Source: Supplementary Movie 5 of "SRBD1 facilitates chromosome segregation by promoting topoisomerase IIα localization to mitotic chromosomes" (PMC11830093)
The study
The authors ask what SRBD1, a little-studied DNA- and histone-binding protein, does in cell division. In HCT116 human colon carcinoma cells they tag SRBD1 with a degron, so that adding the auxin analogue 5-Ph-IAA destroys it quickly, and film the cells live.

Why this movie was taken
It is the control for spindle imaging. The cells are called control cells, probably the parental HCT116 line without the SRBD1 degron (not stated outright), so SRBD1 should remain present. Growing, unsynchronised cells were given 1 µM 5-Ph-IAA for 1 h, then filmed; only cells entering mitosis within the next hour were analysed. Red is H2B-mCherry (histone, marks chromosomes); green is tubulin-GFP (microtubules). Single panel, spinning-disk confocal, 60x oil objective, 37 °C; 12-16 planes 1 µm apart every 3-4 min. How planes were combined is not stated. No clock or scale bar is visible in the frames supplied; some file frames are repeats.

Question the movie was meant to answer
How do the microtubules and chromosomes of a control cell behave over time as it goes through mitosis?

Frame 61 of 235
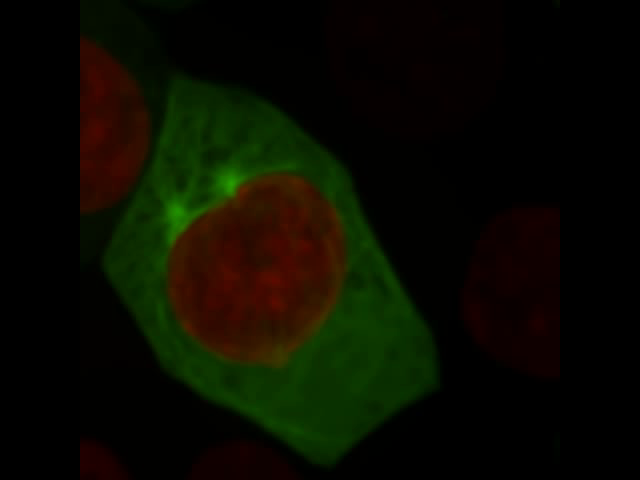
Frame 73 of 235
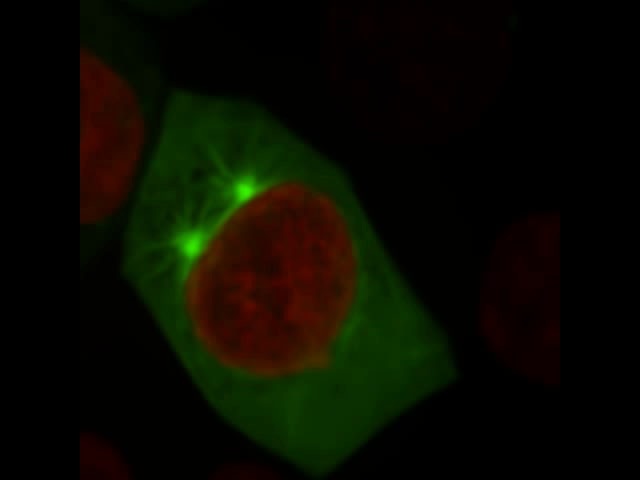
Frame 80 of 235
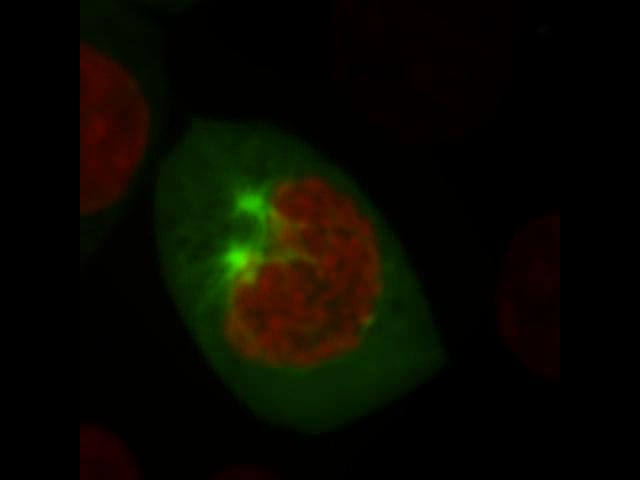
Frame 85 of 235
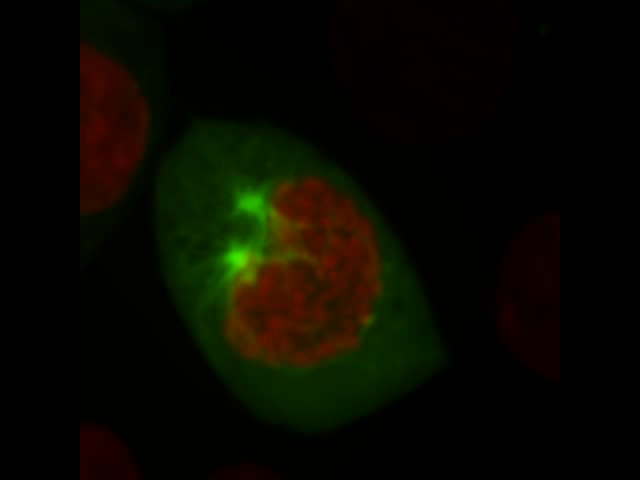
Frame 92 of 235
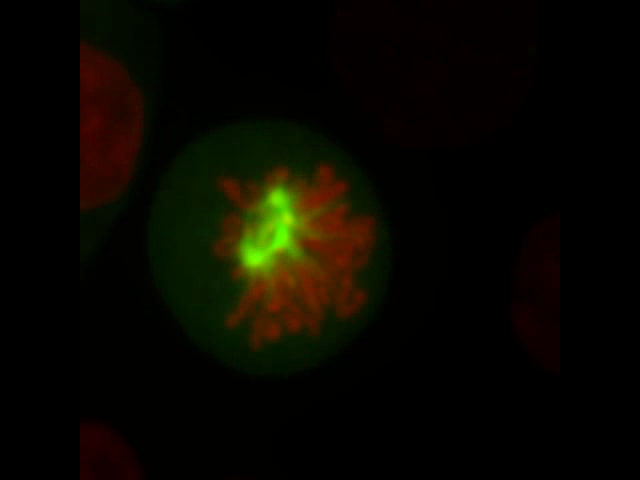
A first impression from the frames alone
The spindle turns from nearly perpendicular to the old interphase long axis until it matches it, although the cell has rounded. Seen: the centrosome pair at 67-73 lies roughly across the long axis of the spread cell. The early spindle (98-113) keeps much of that misalignment. It then swings in one consistent direction (146-179), with another clear swing at anaphase onset (179-186), and ends close to the former long axis. By eye the total is about 75-85 degrees from prophase and 50-60 degrees from the first lens-shaped spindle. The cell outline is almost circular during most of the turn, so its visible shape offers little directional cue. Established: in other cultured cells, retraction fibres and cortical LGN/NuMA/dynein can carry interphase geometry into mitosis. Inference: this cell may be using such a memory, with the last correction made as anaphase begins. The earlier notes reported separate rotations but not the shared endpoint. One cell could match by chance.

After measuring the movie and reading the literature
Rounded cell's spindle turned toward old long axis
In one rounded control cancer cell the division spindle, which began almost crosswise to the cell's earlier shape, turned back and forth and then swung 20-33 degrees as the chromosomes separated, ending 5-18 degrees from the old long axis depending on how that axis is measured, which resembles behaviour already known in HeLa cells.

When an attached cell enters mitosis it rounds up, yet its spindle often still divides it along the axis it had when spread. The reader proposed that this control HCT116 cell does so, with a final correction at anaphase. The tests that would decide it (many cells, cortical or retraction-fibre markers, z-stacks, dynein disruption) cannot be run on this movie, so what follows concerns one cell.

The large turn is real. The two centrosomes lay at 46-47 degrees, the first bipolar spindle at 66-73, late metaphase at 97-101 and anaphase at 129-131. Shifting the pole picks changes these by only 1-3 degrees, and the chromosomes independently give 105-106 late in metaphase and 126-130 in anaphase. The outline was almost circular through most of this. Published stills place frame 178 at anaphase initiation with 4-minute steps, so the axis swung 33 degrees by poles, about 20 by chromosomes, in the 8 minutes around it.

Three results cut against the claim. The spindle went back 21 degrees during metaphase. Early pole distance was much shorter than later, so early tilt is not excluded. And the match depends on the ruler: by second moments the old axis was about 124, and anaphase ended 5-7 degrees away; by longest diameter it was about 112, the spindle was already there at frame 178, and the last swing took it 17-19 degrees past. A random axis would match this well 7-20% of the time (inference).

None of five other movies opened gives a clear repeat. An SRBD1-depleted cell's spindle approached its cell axis, turned back, then overshot it, and that cell stayed elongated. Histone-only movies give one loose match, one mismatch and two without a usable reference.

The source paper prints these stills without mentioning orientation. The behaviour is known. HeLa spindles reorient to the interphase axis after rounding (PMC7521479), and chromosome axes can differ by as much as 30 degrees between anaphase onset and six minutes later (PMC4910015). A further study finds the prometaphase axis the better predictor (PMC12193269), which would fit this cell's last elongated frame but cannot be tested with one cell.

I judge it about even that former geometry contributed, and about one in four that the anaphase swing was a correction toward it. What remains is one HCT116 example of a known kind of behaviour; memory and mechanism are untested.

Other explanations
1. Chance endpoint of a wandering spindle. For: pole axis 95-85-92-81-74-91 in metaphase, chance match 7-20%, definition-dependent endpoint, Movie 6 reversal and overshoot. Against: strongly directional movement after frame 148, although plate normal also dips from 103 to 92. About 0.35.
2. A cue present during mitosis: neighbour on the left or slight non-roundness at 131-150 deg in frames 136-160. Against: the outline axis was lost by 172-178, before the largest swing. About 0.12.
3. Out-of-plane tilt read as rotation: possible before frame 118, unlikely for the late swing, which chromosomes also show. About 0.03 for the main result.
4. Splicing or repeat-frame artefact: order regular, published stills agree. Rotation of the whole cell cannot be separated from spindle rotation.

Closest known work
PMC7521479 (opened in passages) is nearest: HeLa bipolar spindles reorient to the interphase long axis in rounded cells, with LGN crescents; 94 control trajectories on lines and an unpatterned example. Same: crosswise start, turn after rounding. Differs: HeLa, many cells; reorientation there starts from about 9 min after envelope breakdown, here the axis still changes about an hour in.
PMC4910015 (opened in passages): HeLa division axis follows retraction geometry; chromosome angle at anaphase onset and 6 min later differs by as much as 30 deg. Same: late swing of similar size.
PMC12193269 (opened in passages): long prometaphase axis predicts orientation better than interphase axis in HeLa and NIH/3T3. Here they nearly coincide by moments (124, 127) but differ by Feret (112, 134-144); the anaphase axis (129-131) lies nearer the prometaphase value, one cell only.
PMC6959978 (abstract only): telophase correction in mouse epidermis.
Left as new: one HCT116 example with a late swing.

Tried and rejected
Whole-spindle moments fail before frame 70 and after 202, so poles were used and checked by pick jitter and by chromosomes. A persistent metaphase elongation as the cue: present at 136-160, gone by 172-178. A single definition of the long axis: rejected, moments and Feret differ by about 12 deg. Nuclear axis and H2B haze as cell-axis stand-ins: too weak. Faint dividing neighbour, upper right: cropped, no outline. Searching for an HCT116-specific report: none found.

